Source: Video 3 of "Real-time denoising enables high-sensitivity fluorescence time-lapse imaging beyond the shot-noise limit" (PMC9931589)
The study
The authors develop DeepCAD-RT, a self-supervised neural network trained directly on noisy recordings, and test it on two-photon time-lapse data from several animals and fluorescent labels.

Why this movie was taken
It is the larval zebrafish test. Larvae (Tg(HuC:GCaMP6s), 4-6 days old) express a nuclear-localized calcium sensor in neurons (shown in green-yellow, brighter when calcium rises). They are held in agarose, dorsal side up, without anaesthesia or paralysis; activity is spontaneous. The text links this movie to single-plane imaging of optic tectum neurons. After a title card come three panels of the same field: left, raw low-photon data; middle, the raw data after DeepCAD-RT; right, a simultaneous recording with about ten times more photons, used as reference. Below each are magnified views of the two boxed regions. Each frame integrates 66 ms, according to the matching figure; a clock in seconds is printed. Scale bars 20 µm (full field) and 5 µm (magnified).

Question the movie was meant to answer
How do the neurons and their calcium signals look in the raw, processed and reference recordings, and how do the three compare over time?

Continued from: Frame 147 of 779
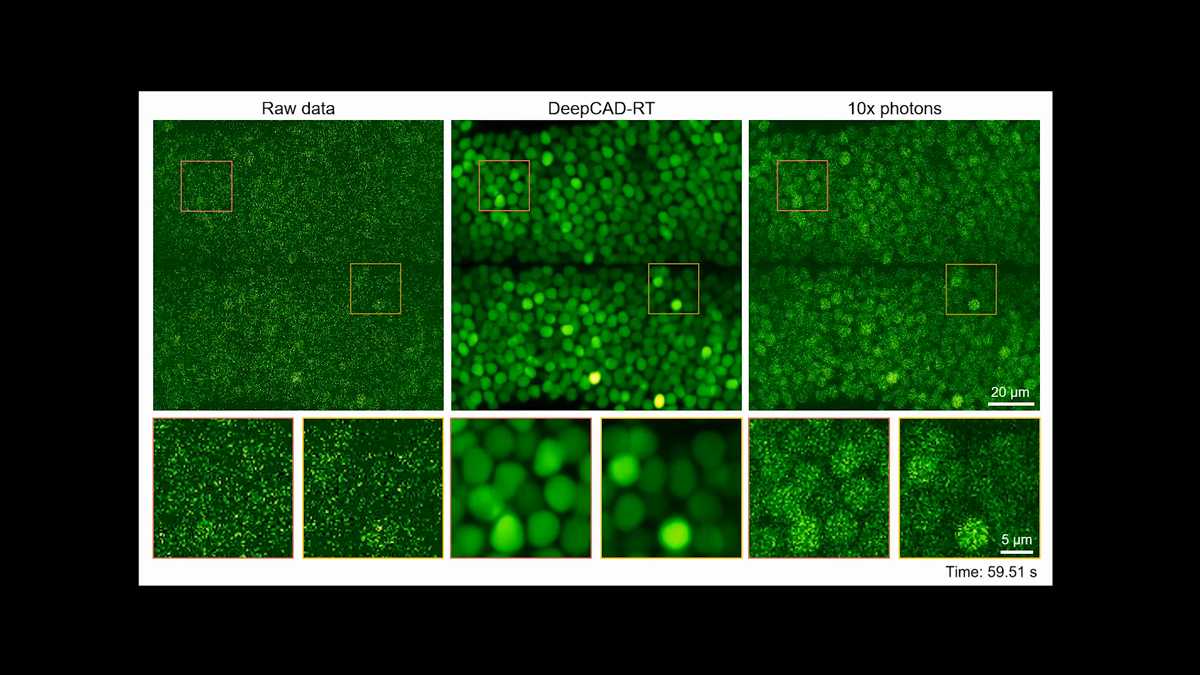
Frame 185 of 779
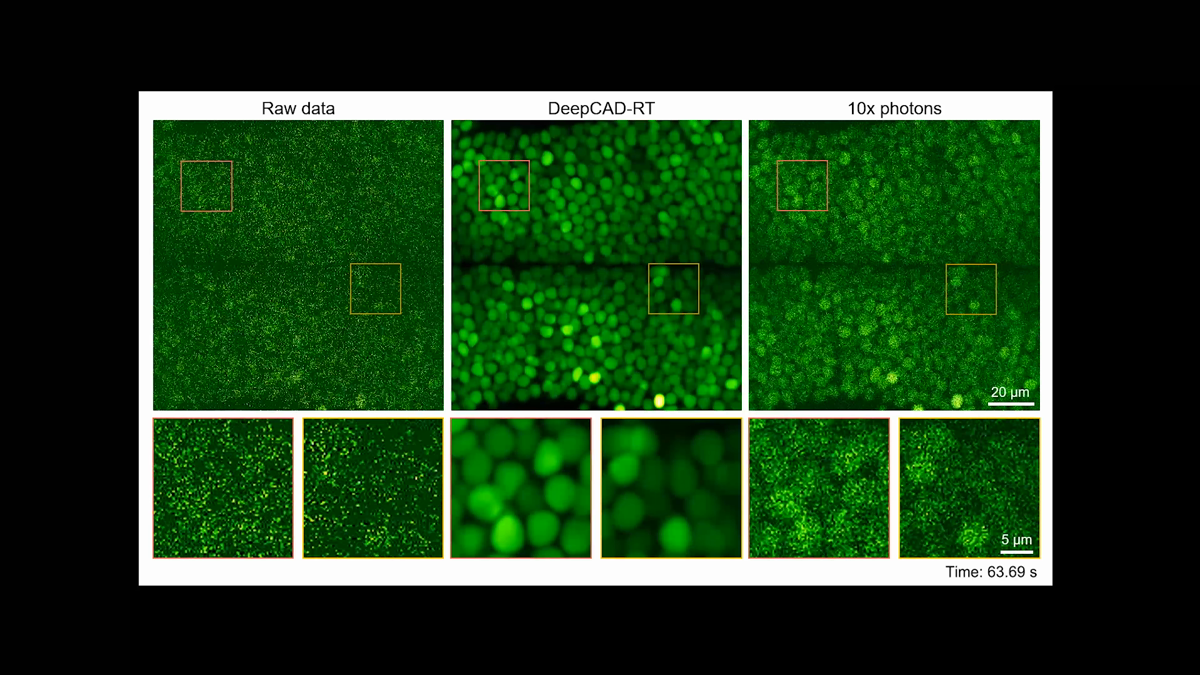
Activity in the same half is now carried by single neurons. The lower nucleus of the second boxed region does not simply decay: after its burst it holds a plateau in the reference until about 62.3 s and is only modestly raised by 63.69 s. Its first fall took about a second, so this long shoulder probably reflects continued low-rate firing rather than slow calcium clearance.

Meanwhile, a neuron near the field's lateral edge, deep to that box, fires as a separate event: its nucleus brightens from about 59.5 s, is among the brightest from 61 to 62 s and has largely faded by 63.7 s. A nucleus beside one of the two persistently bright cells brightens from about 61.5 s, in the reference too. That bright cell looks dimmer by the end in the processed view, but the reference does not share the loss, so it cannot be read as falling calcium.

Nuclei hold position up to 63.69 s, so no twitch explains these changes. Staggered timing could reflect synaptic spread or independent firing.

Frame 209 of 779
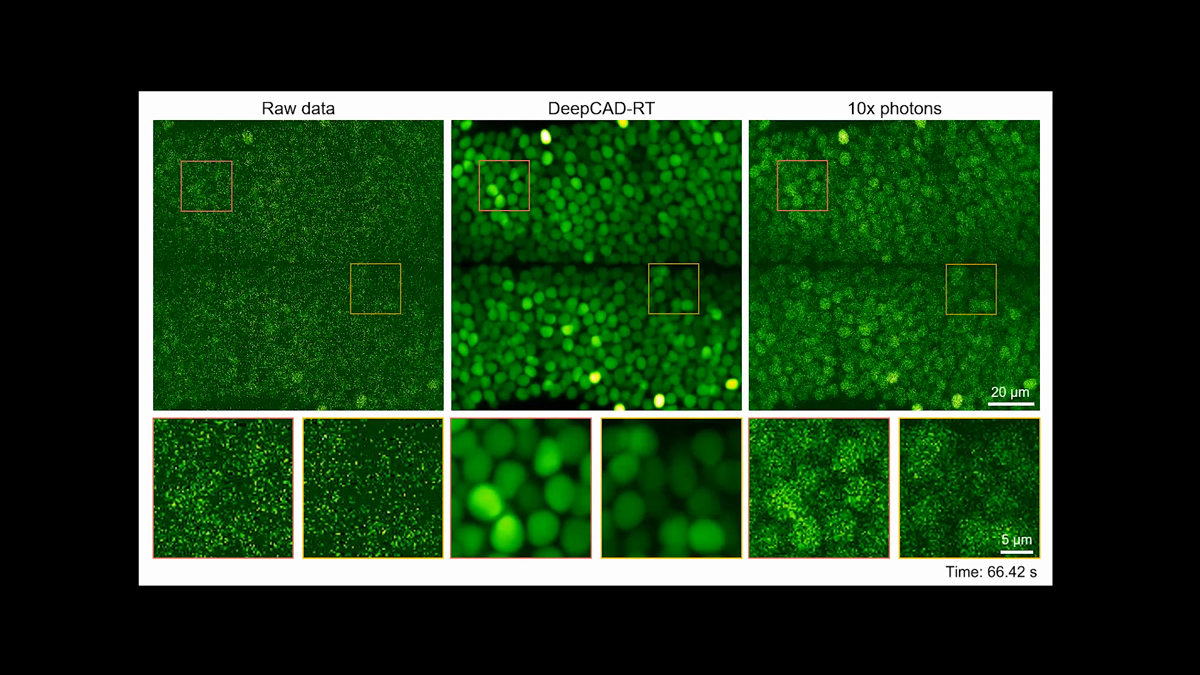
The larva twitches. At 63.89 s nuclei across the whole field lose their shapes and places for one exposure in the raw and reference panels, and they are back by 64.09 s, about 0.2 µm from where they were. No single shift within the plane restores them, so the brain probably also moved in depth. The processed panel, which leans on neighbouring time points, shows no sign of the jerk. A much smaller jolt follows at 64.8 s.

Three nuclei drop abruptly with the twitch and stay low: the lower and upper-left cells of the second boxed region and one persistently bright lower-edge cell. A lasting focal offset could dim them. Motor-related inhibition of tectal neurons is known [PMC10667368] but is brief, so it fits less well.

Other neurons rise. Across the probable midline, one near the outer edge brightens from about 64.3 s to be among the brightest by 65.5 s, visibly so in the raw panel; one far from the midline on the near side follows. The boxed neighbour and the first region's upper partner also gain from about 65 s. One twitch cannot show whether movement recruited them.

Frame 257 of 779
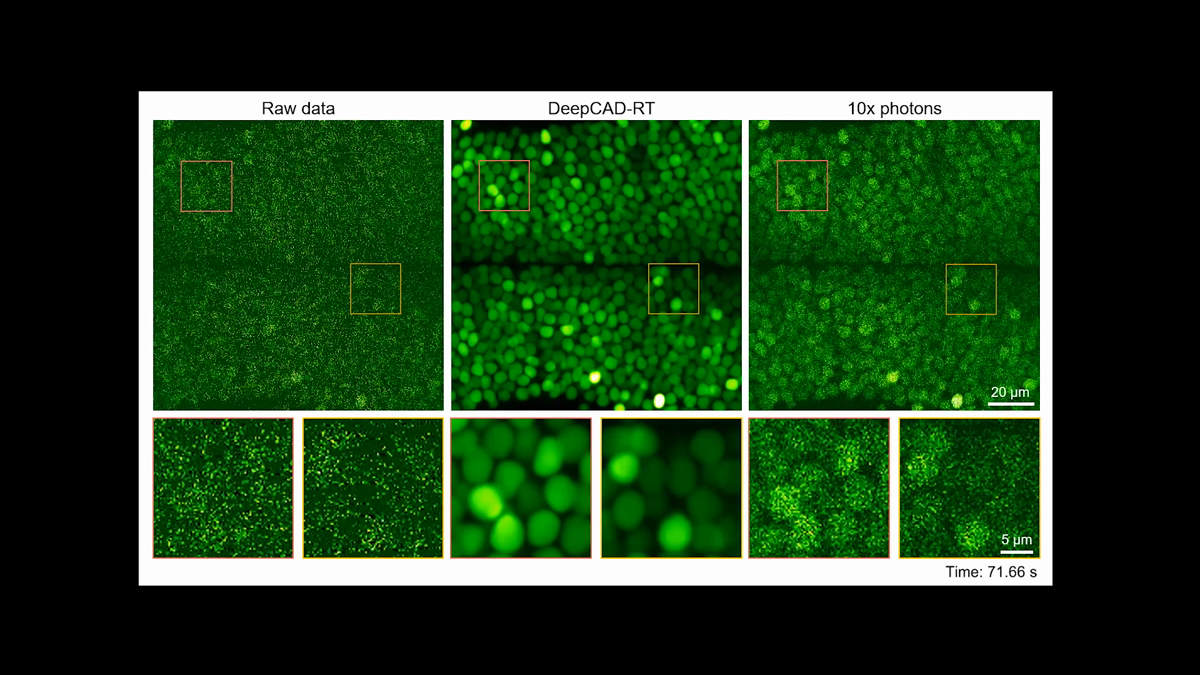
Calcium activity alternates between neighbouring neurons in the half that fired first. In the second boxed region, the neighbour of the lower nucleus peaks near 68 s and fades, losing half its rise in about 1.3 s, while the lower nucleus recovers from about 68 s, overtakes it by 69 s and stays bright at 71.66 s. The upper-left nucleus of that region recovers over the same seconds, as does the lower-edge cell that had dimmed with it at the twitch. A shared recovery of cells that fell together suggests that part of it is tissue settling back into focus, so the lower cell's gain need not be a second burst. The neighbour's rise, which the others do not share, is safer to read as firing.

Deeper in this half, another neuron brightens only briefly, around 68-69 s. Across the midline, the outer-edge neuron stays high to 67.5 s, falls, and lifts again near 70 s; a neuron about 35 µm away, at the border of the field, rises and falls with it both times. Another in the field's corner on that side brightens strongly from about 67.5 s. Nuclei hold position here, with no further twitch.

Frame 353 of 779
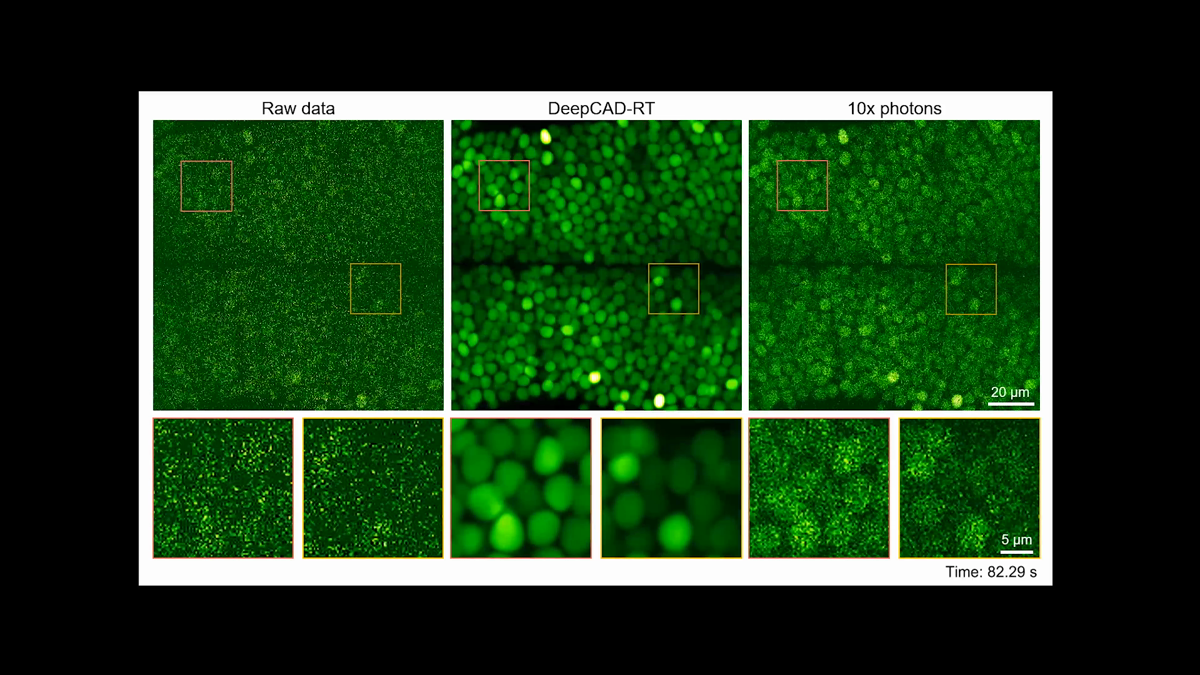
Neurons on both sides of the probable midline fire, some alone and some in small groups. In the second boxed region, the lower nucleus brightens from 72.3 s, peaks at 72.6-73.6 s and returns to its earlier raised level by 75.2 s, with a raw photon cluster at the peak. Several other nuclei in its half rise within the same second, but fewer and more weakly than in the first assembly. The tissue is jolted slightly for one exposure at 72.99 s and again at 78.11 s, too briefly to produce rises that last seconds.

Across the midline, the outer-edge neuron that fired earlier begins again near 76.5 s, peaks at 77.8 s, dips, and is high once more from about 79.5 s to 82.3 s, visibly so even in the raw panel. The border neuron 35 µm away and two close neighbours share the 77.8 s peak. That repeats the partnership seen at 67 and 70 s, so common input or mutual excitation is becoming more plausible than coincidence.

In the first region, the upper partner fades from about 77 s while the lower stays bright, so touching neurons are not locked together. The brightest lower-edge cell remains high.

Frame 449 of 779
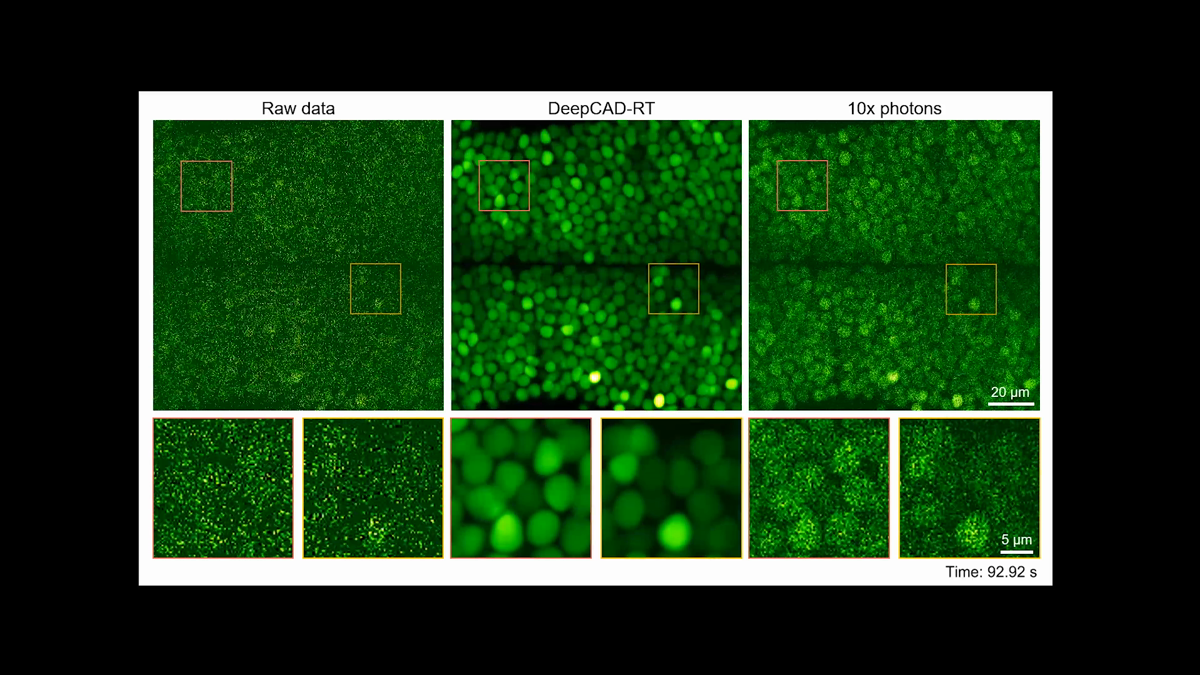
A group of neurons near the outer edge across the probable midline fires together. At 88.0-88.5 s the neuron that had been bright around 82 s surges again, and one about 10 µm away, a third close by, one on the far side of the first boxed region and the border neuron peak within half a second of it. The reference shows all of them and the brightest appears even in the raw panel. The close neighbour loses half its rise in about 0.9 s, and all are low by 90.2 s, so firing stops about as sharply as it began. Since several of these cells had already peaked together, shared input or recurrent excitation probably links them.

The lower neuron of the second boxed region fluctuates on its own schedule: raised from about 85.8 to 89.4 s, low by 91.2 s and bright again by 92.9 s, in the reference too. A slight jolt of the tissue at 90.0 s may sharpen that fall, but lasts one exposure and cannot keep it low for two seconds. The upper-left neuron of that region fades after about 87.7 s, while its partner is still high. In the first region, the lower nucleus stays bright as the upper dims further.

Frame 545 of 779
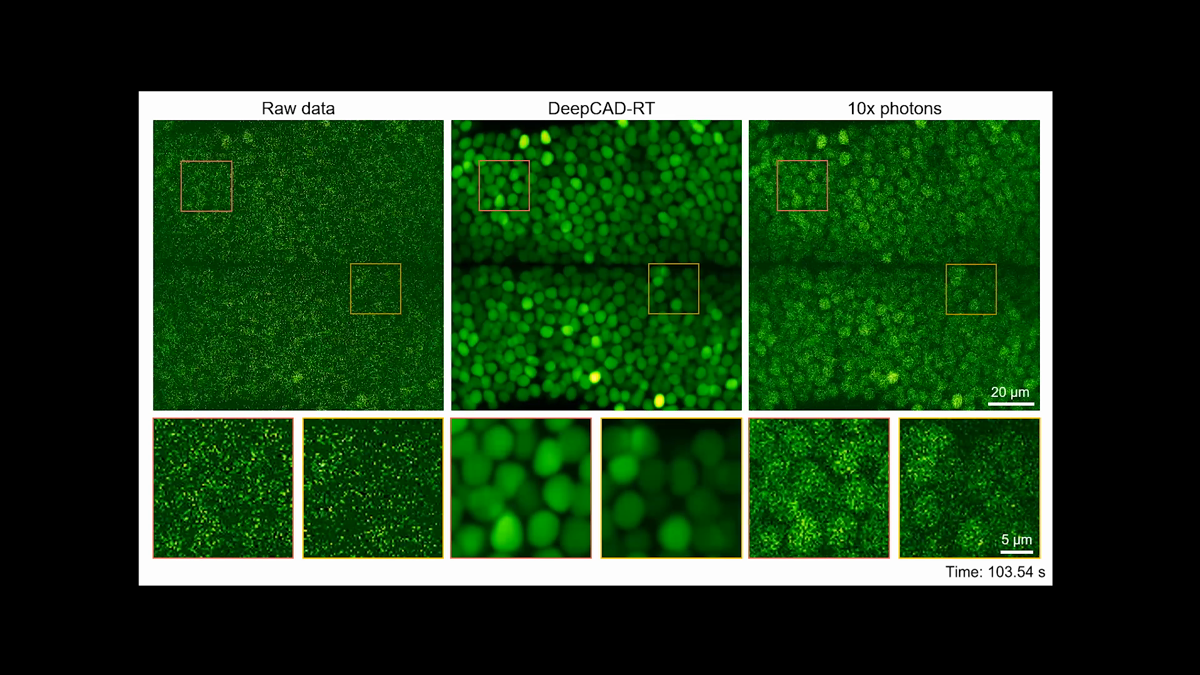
The outer-edge group across the probable midline starts another joint burst, while the lower neuron of the second boxed region grows quiet. The boxed nucleus dims by 94.7 s, brightens at 96.4 s, drops by 98.2 s and stays low to 103.5 s, and the reference follows these swings. Each refilling suggests a short burst followed by calcium clearance, and a fall over a second or so is ordinary for the nuclei in this plane.

Across the midline, two neighbouring nuclei about 10 µm apart that did not stand out at 101.8 s are among the brightest by 103.5 s, visibly so even in the raw panel, and the border neuron 35 µm away rises with them. These cells also peaked together near 88.5 s, so they probably form a recurring assembly with shared input or mutual excitation. The link is not absolute: one of the two neighbours brightens without the other near 100.7 s.

The neuron at the lateral edge of the first-active half fades steadily, as expected when firing slackens. Most other nuclei, including the first region's bright lower cell, change little.

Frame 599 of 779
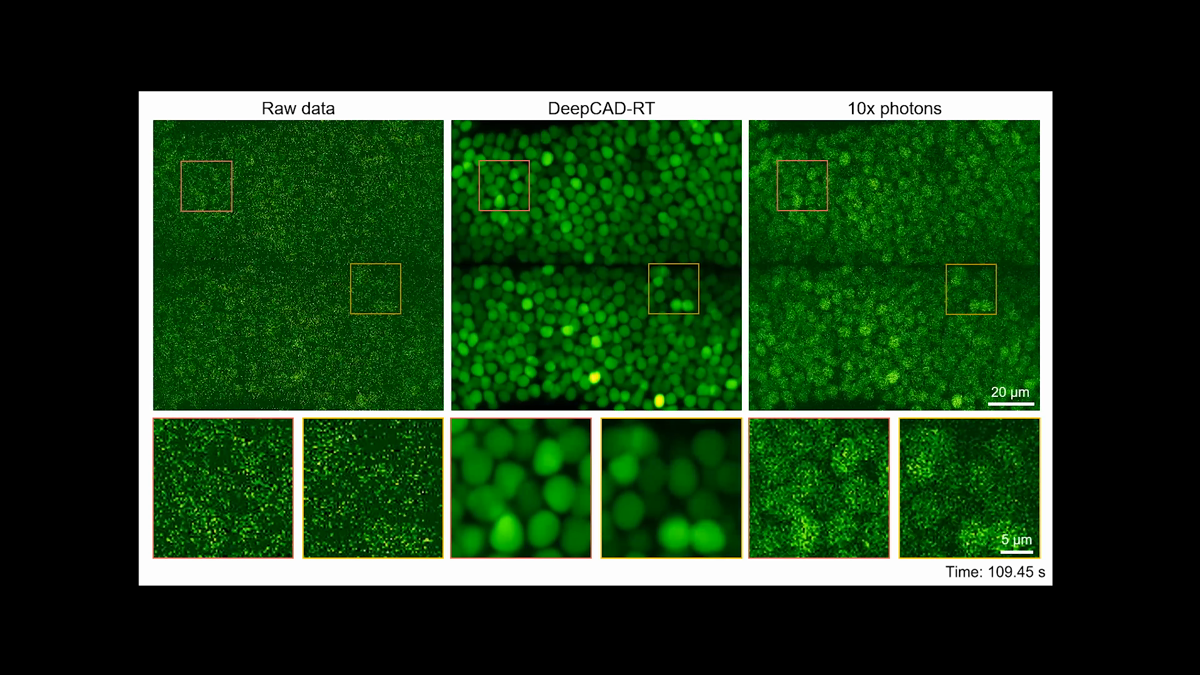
The lower neuron of the second boxed region fires again after its quiet spell. Its nucleus brightens over 104-106 s, peaks near 107.5 s, when raw photons also cluster there, and is dimmer by 108.4 s. As it dims, the touching neighbour, which was barely visible at 107.5 s, rises within a second and matches it by 109.5 s, in the reference too. These two cells also took turns near 66-69 s, but two handovers between cells that each fire now and then could easily be chance.

Across the probable midline, the outer-edge pair loses half its rise within about 0.7-0.9 s of its 103.5 s peak, and both cells, with the border neuron, are back near baseline by 105.3 s. That matches the fall after their burst at 88.5 s and the roughly one-second falls of other nuclei here, and surrounding nuclei keep their brightness and places, so firing that ended together explains it without a focal shift. The shared ending supports a common drive.

Most other nuclei, including the persistently bright lower-edge cells, change little and hold position.

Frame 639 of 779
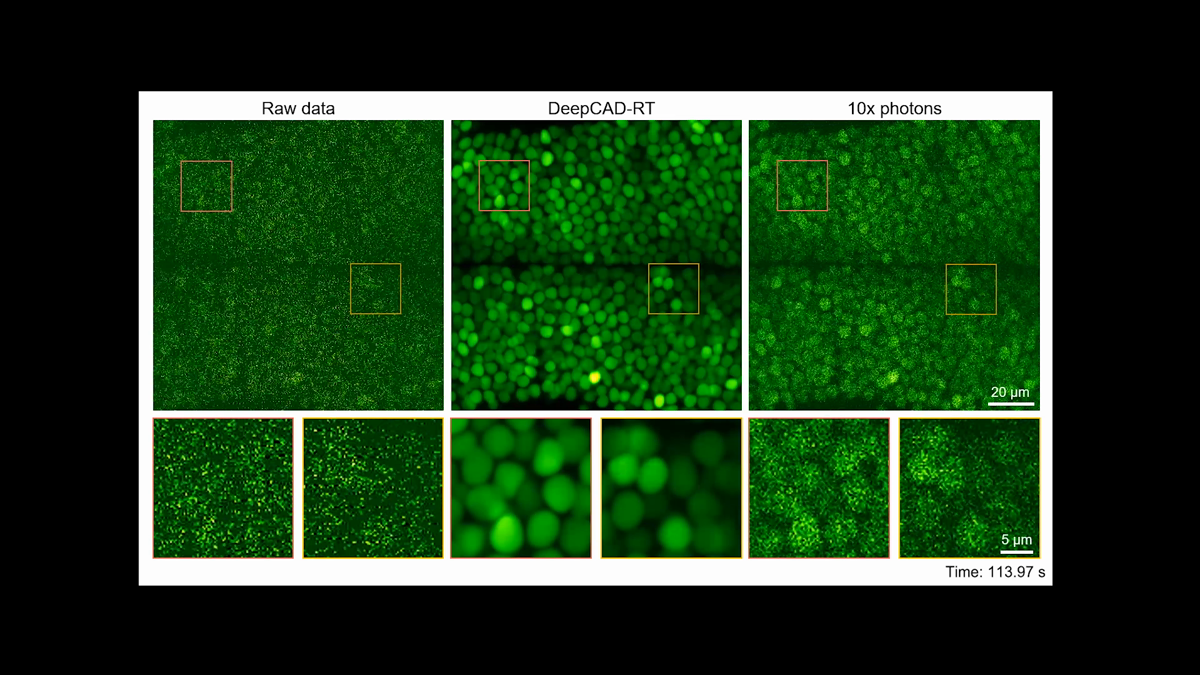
Activity in the second boxed region moves between neighbouring neurons again. The lower nucleus and its touching neighbour are matched until about 110.25 s. By 111.1 s the lower cell has brightened, probably with another burst, while the neighbour is already falling; in the reference the neighbour loses half its rise in about 1.1 s and reaches background by 112.5 s, an ordinary clearance for nuclei in this plane. The steeper drop in the processed view needs no change of focus.

A third neuron, beside the upper-left one and no closer to the midline, rises from about 110.8 s, while the lower cell is still climbing, peaks near 113 s and eases by 113.97 s. Because its rise begins before the lower cell fades, release from that cell's inhibition is not needed; staggered input or independent bursting fits as well.

Deeper in the same half, a neuron that fired at 58, 68 and 73 s brightens once more near 112 s, so repeated bursts seconds apart are common here. The outermost lower-edge cell dims modestly, while the first region's bright lower nucleus and most other cells change little.

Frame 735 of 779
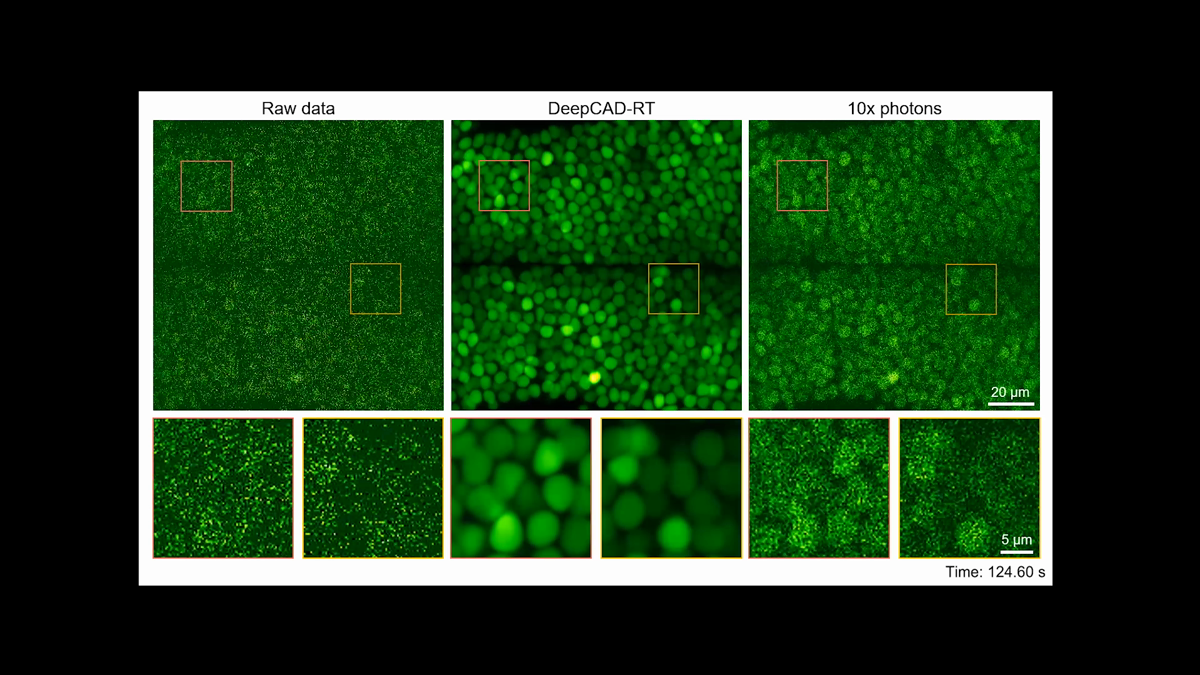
The outer-edge group across the probable midline becomes active again. The neuron that led its earlier bursts and the border neuron 35 µm away peak at 117.3 s. Others follow: the close neighbour of the first, a cell on the far side of the first boxed region and one farther along the same edge are brightest at about 118.5-120 s and back down by 122 s. The reference shows these rises. This episode is looser than the joint peaks at 88.5 and 103.5 s, but the same cells return, which fits a recurring assembly with variable timing.

In the other half, the lower neuron of the second boxed region climbs after 115.7 s, stays raised to about 120.4 s with its highest level near 119 s, and falls by 121.7 s. The third neuron of that box, bright at 113.97 s, is near background by 115.7 s while its touching neighbour stays raised. Its fall from the peak takes two to three seconds, as expected of calcium clearance.

The outermost lower-edge cell has faded steadily and lost its lead, whereas its bright companion persists in every panel. The first region's lower nucleus stays high. No twitch is visible.

